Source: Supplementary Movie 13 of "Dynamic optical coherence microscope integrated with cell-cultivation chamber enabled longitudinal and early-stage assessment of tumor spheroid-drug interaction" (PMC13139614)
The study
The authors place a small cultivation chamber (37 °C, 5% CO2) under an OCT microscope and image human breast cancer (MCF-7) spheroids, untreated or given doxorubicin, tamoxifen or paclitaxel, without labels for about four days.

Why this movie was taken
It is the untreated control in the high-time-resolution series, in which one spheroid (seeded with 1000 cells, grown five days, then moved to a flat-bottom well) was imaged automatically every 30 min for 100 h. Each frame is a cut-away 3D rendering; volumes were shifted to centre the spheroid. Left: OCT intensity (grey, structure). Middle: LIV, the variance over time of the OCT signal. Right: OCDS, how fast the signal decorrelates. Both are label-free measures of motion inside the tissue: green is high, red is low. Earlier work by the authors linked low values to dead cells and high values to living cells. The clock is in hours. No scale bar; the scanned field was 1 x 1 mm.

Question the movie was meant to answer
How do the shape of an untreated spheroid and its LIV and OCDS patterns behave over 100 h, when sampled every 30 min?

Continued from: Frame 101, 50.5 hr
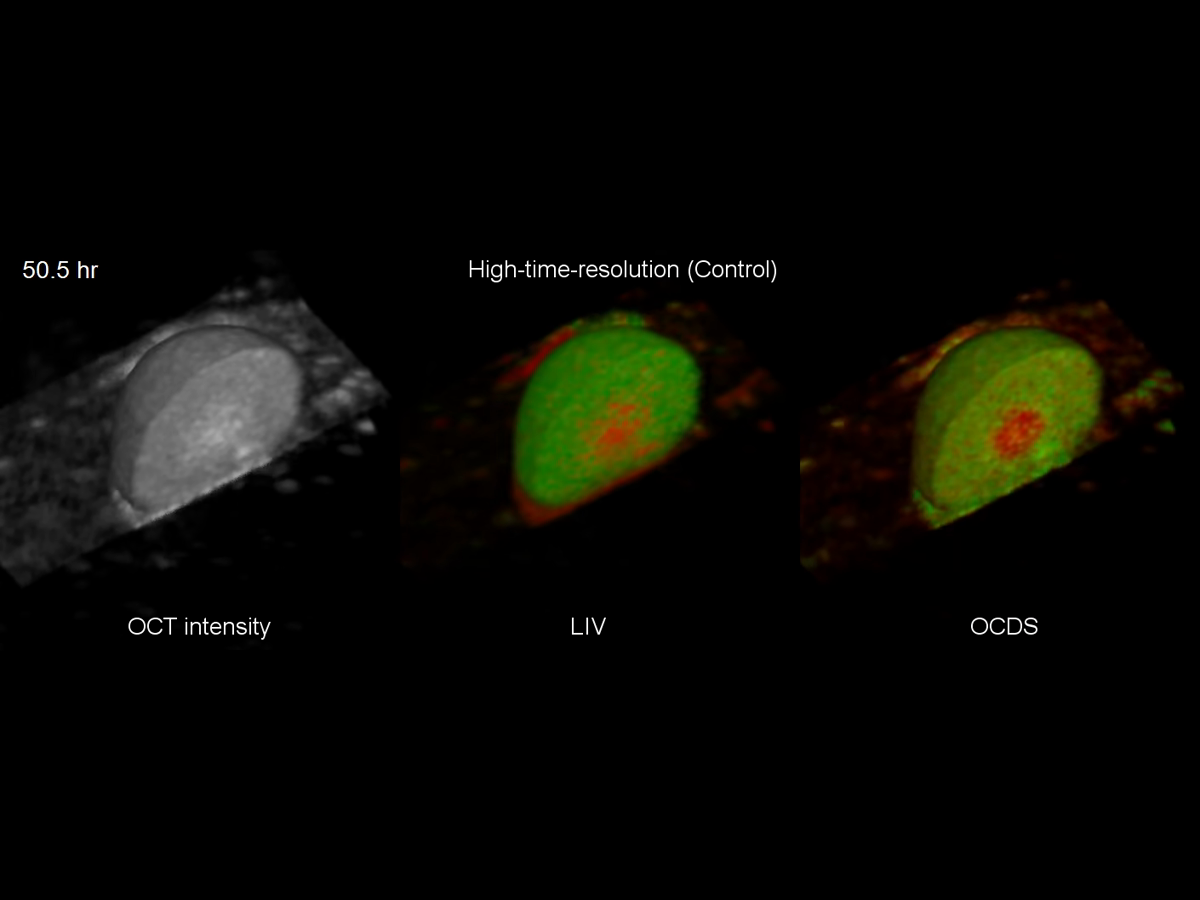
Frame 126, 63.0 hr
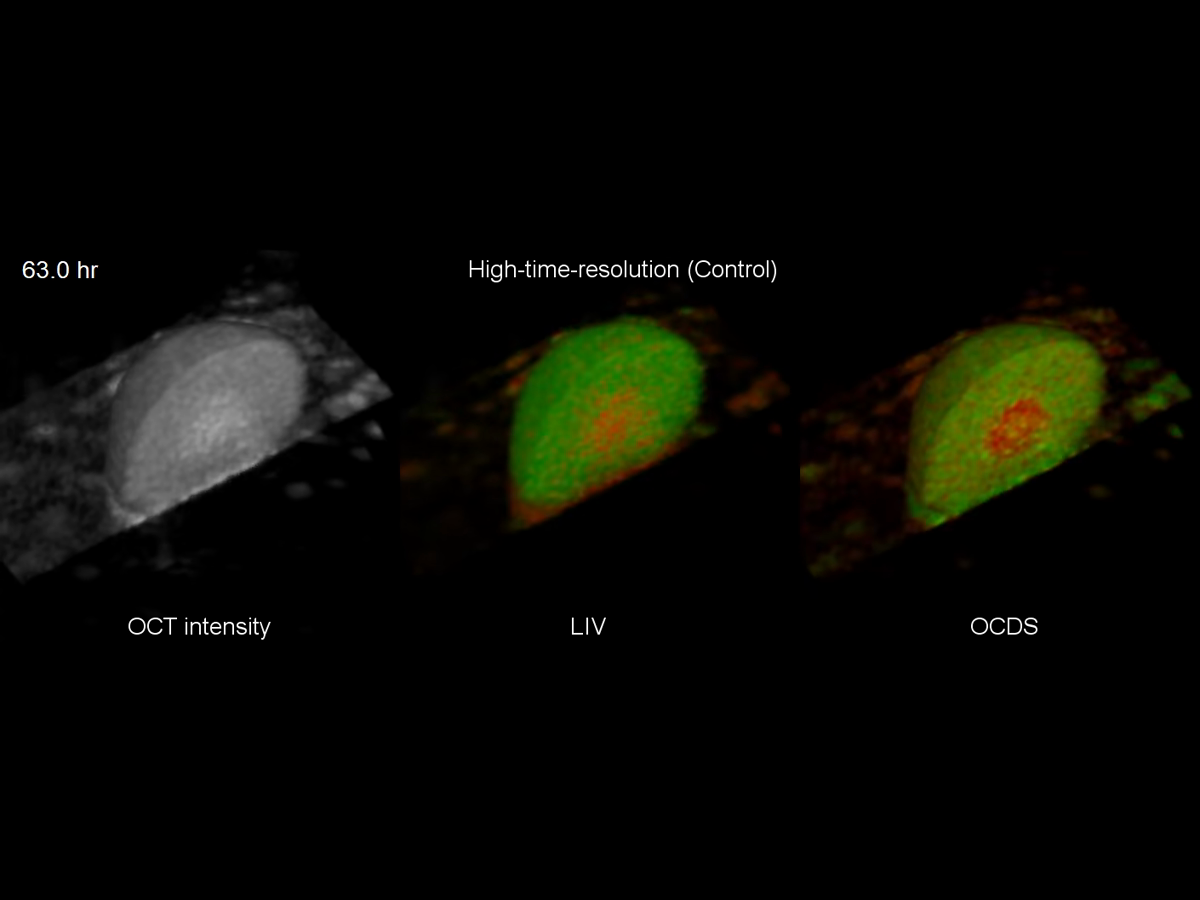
The spheroid's low-OCDS core keeps widening while overall growth slows a little. From 50.5 to 61 h the core enlarges by roughly a fifth across, whereas the smooth outline gains about 5%, somewhat less than over the previous 12 h. The core therefore continues to outpace the whole. More inner cells are probably losing the transport of living cells as supply falls short, and slower division or greater cell loss could be curbing growth; neither is measured here.

The low-LIV zone hardly spreads over the same hours and stays more diffuse than the OCDS core, grading into active tissue through speckles. The two measures have parted: cells newly joining the low-OCDS core still fluctuate appreciably. This suits a margin of mixed, stressed or early-dying cells. Bright scattering spreads over a wider central zone along with the OCDS core, perhaps from dense packing or condensing dying cells.

At 60.5 h LIV rises in the core and along the motionless base together, and at 63 h the core's OCDS turns patchy as OCDS rises along the base and in debris outside. As at 48.5-50.5 h, disturbances are likelier than recovery of core cells.

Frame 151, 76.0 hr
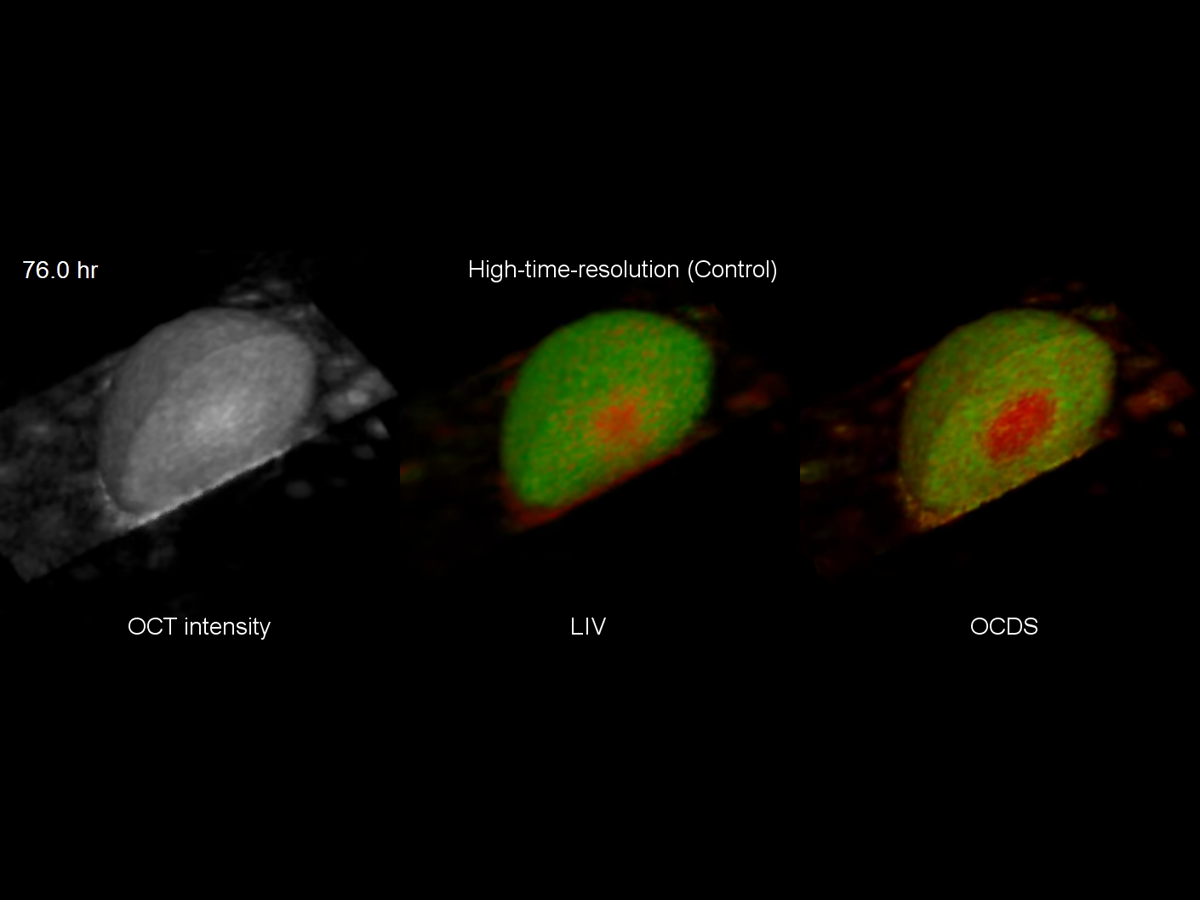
The spheroid's growth continues to slow gently while its low-OCDS core becomes more uniform and keeps widening. The smooth outline gains only about 4-5% across between 63 and 76 h, without a burst, so the slowing of the previous interval persists. Cell division probably still outpaces loss, although swelling or settling could contribute. Since 50 h the dome has widened more than it has risen, so some spreading over the well floor is possible.

The low-OCDS core is solid again by 65.5 h as debris outside returns to low values, supporting a passing disturbance at 63 h over recovery. The core then enlarges gradually, by about 15% across, several times the proportional gain of the whole spheroid, as expected if growth keeps moving central cells beyond adequate supply.

The low-LIV zone grows more slowly than this, and its dense centre, conspicuous at 76 h, varies from one time point to the next with little net change. Its margin stays speckled, probably with mixed or partly stressed cells. The broad central zone still scatters brightly; dense packing or condensed remnants could explain it, but death itself is not measured.

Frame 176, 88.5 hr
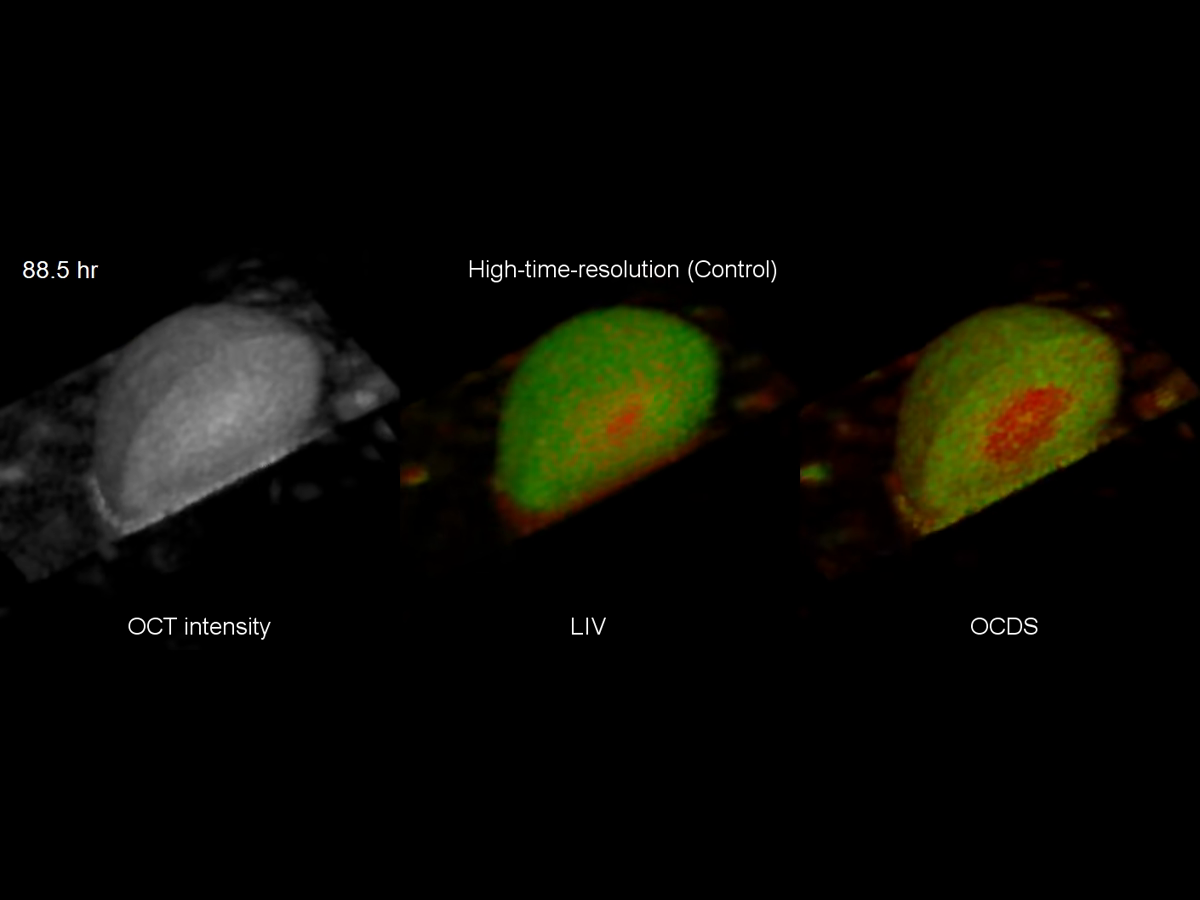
The spheroid's low-OCDS core keeps widening while the whole grows at the same gentle pace as before. The low-OCDS region changes little until about 82 h, then is wider by 86.5-88.5 h, up by roughly a fifth across since 76 h, whereas the smooth outline gains only about 5%. More inner cells are probably losing the motion of living cells as supply falls short, and growth has slowed since the first two days without yet reaching a plateau. The apparent shrinkage of the core at 84.5 h coincides with a shifted cut face and reverses by 86.5 h, so it is not recovery.

LIV does not follow OCDS closely. Its dense centre loosens and re-forms with no net change, and the wider speckled zone of intermediate values spreads only slightly. Cells added to the low-OCDS core therefore still fluctuate appreciably. Stressed or early-dying cells might do so; residual motion in remnants is also possible. In other spheroids this group has suggested that core LIV starts high when cells begin to die and falls as necrosis runs its course (PMC10505213), which would fit such a lag. At 77.5-78 h LIV rises along the motionless base too, so that brief change is probably a disturbance. The outer shell keeps high LIV, so most of it probably remains alive.

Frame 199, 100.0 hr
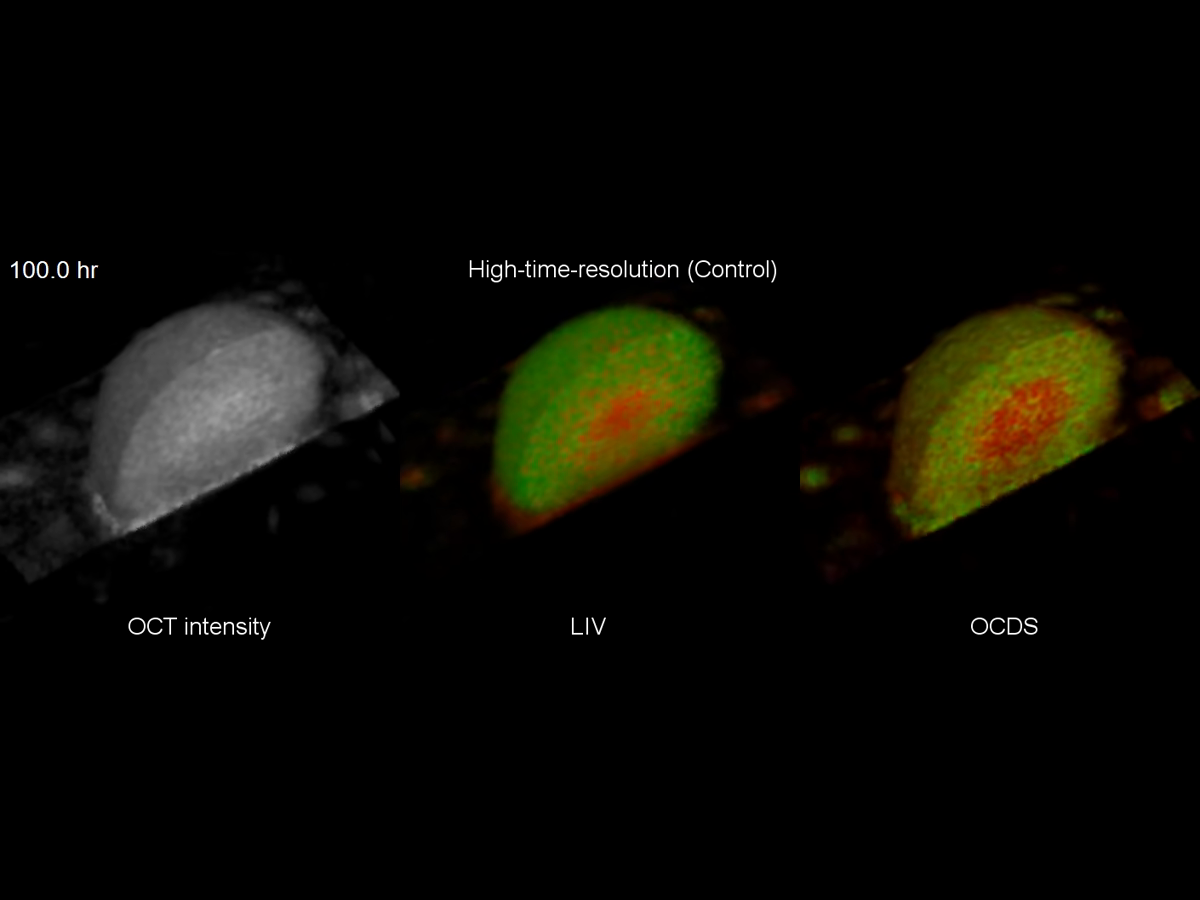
The spheroid ends the recording still growing slightly around a core whose quiet zone makes its largest late advance in LIV. The smooth outline widens by only about 2-3% over these 11.5 h and no longer rises, the slowest growth since it began. Cell loss or slower division may now nearly balance proliferation, but a plateau is not reached.

The low-LIV zone, which had barely spread for a day and a half, enlarges by about two-fifths in area, and its dense centre roughly doubles, mostly between 90 and 98 h. LIV therefore catches up with OCDS: cells already in the low-OCDS core are probably losing their remaining internal motion, as dying cells would when transport stops and remnants settle. The low-OCDS core itself still spreads, by about 7% across. Both readings rise in the core at 90 and 94 h, when LIV also rises along the motionless base, and OCDS turns patchy at 100 h as it rises in outside debris; disturbance is likelier than revival.

Across 100 h, an untreated spheroid has grown while developing a low-motion core inside an active shell, as diffusion-limited supply would predict. Death and oxygen were not measured.

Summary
MCF-7 cells in this spheroid adhere to one another and have no vessels, so oxygen and nutrients must diffuse in from the medium. LIV and OCDS report motion inside the tissue, much of it ATP-driven in living cells. At 0 h nearly all of the cut face is active, apart from a small, ragged low-LIV patch near the centre. Through about 18 h this patch persists without spreading, while the OCDS speck there is lost by about 6 h. From about 9 h the smooth outline widens steadily, by 7-10% per half-day at first and 2-3% over the last, finally reaching about 1.65 times its starting width. Cell division probably outpaces loss, though settling or swelling could contribute. The low-LIV patch doubles in area by 22-26 h, a solid low-OCDS core forms by 30 h, and the latter then widens to the end, always faster in proportion than the spheroid. The low-LIV zone, with speckled margins, spreads little between about 50 and 90 h and then catches up. By 100 h growth is slow, not stopped, around a broad quiet core, while the outer shell remains active. Core cells are probably starving and dying, but neither death nor oxygen was measured.

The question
The movie answers partly: clearly for this one spheroid's trends, less so for changes over half-hour to few-hour intervals. The spheroid stays smooth and grows into a broader, relatively flatter dome: in this view its height rises about 1.5-fold against 1.65-fold in width, and height levels off after 88 h. High LIV persists in the outer tissue, while the central low-LIV zone broadens with a graded, fluctuating margin. Low OCDS goes from a speck (0 h), through none (6-20 h), to a compact patch (38 h) and a broad core (63, 100 h). Frequent sampling shows that these changes are gradual and that many brief reversals (8.0, 26, 33.5, 39, 43, 60.5, 63, 90, 94 h) coincide with shifts in debris, base or medium, so they are probably disturbances. Three companion controls from the same study also grew smoothly and showed low-OCDS cores by 100 h, but the lasting core appeared at very different times, from about 44 h to after 80 h. One spheroid, shown through one cut face, cannot establish typical timing or cell death.

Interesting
First, the tissue between the OCDS core and the rim thins by only about 10-15% from 38 to 100 h, while the core grows from about one-sixth to two-fifths of the width. This could mark a nearly fixed supply distance. Confidence is moderate, from estimates on one plane. Measuring it in 3D at different oxygen levels, with a hypoxia probe, would test it.

Second, LIV and OCDS do not keep one order. Here low LIV precedes a stable low-OCDS core by about 30 h; in one companion control (Movie 9) a low-OCDS core at 92-100 h sits in tissue of high LIV. In another (Movie 1) an initial low-OCDS spot is lost by 4 h while low LIV persists, as here, so transfer to the new well or fresh supply may briefly alter core motion. Nor need low OCDS mean slow: in this group's earlier MCF-7 work such centres decorrelated very fast, possibly as necrosis proceeded (PMC10505213). Confidence in any fixed path from weak motion to death is low. Faster OCT sampling with live/dead and ATP staining of matched sections at 8, 38 and 100 h would help.

Third, the core lies closer to the well floor than to the apex (8.5, 38 h). The floor may block supply from below. Confidence is low, because viewing angle and depth affect the picture. Suspended or permeable-membrane culture should centre the core.

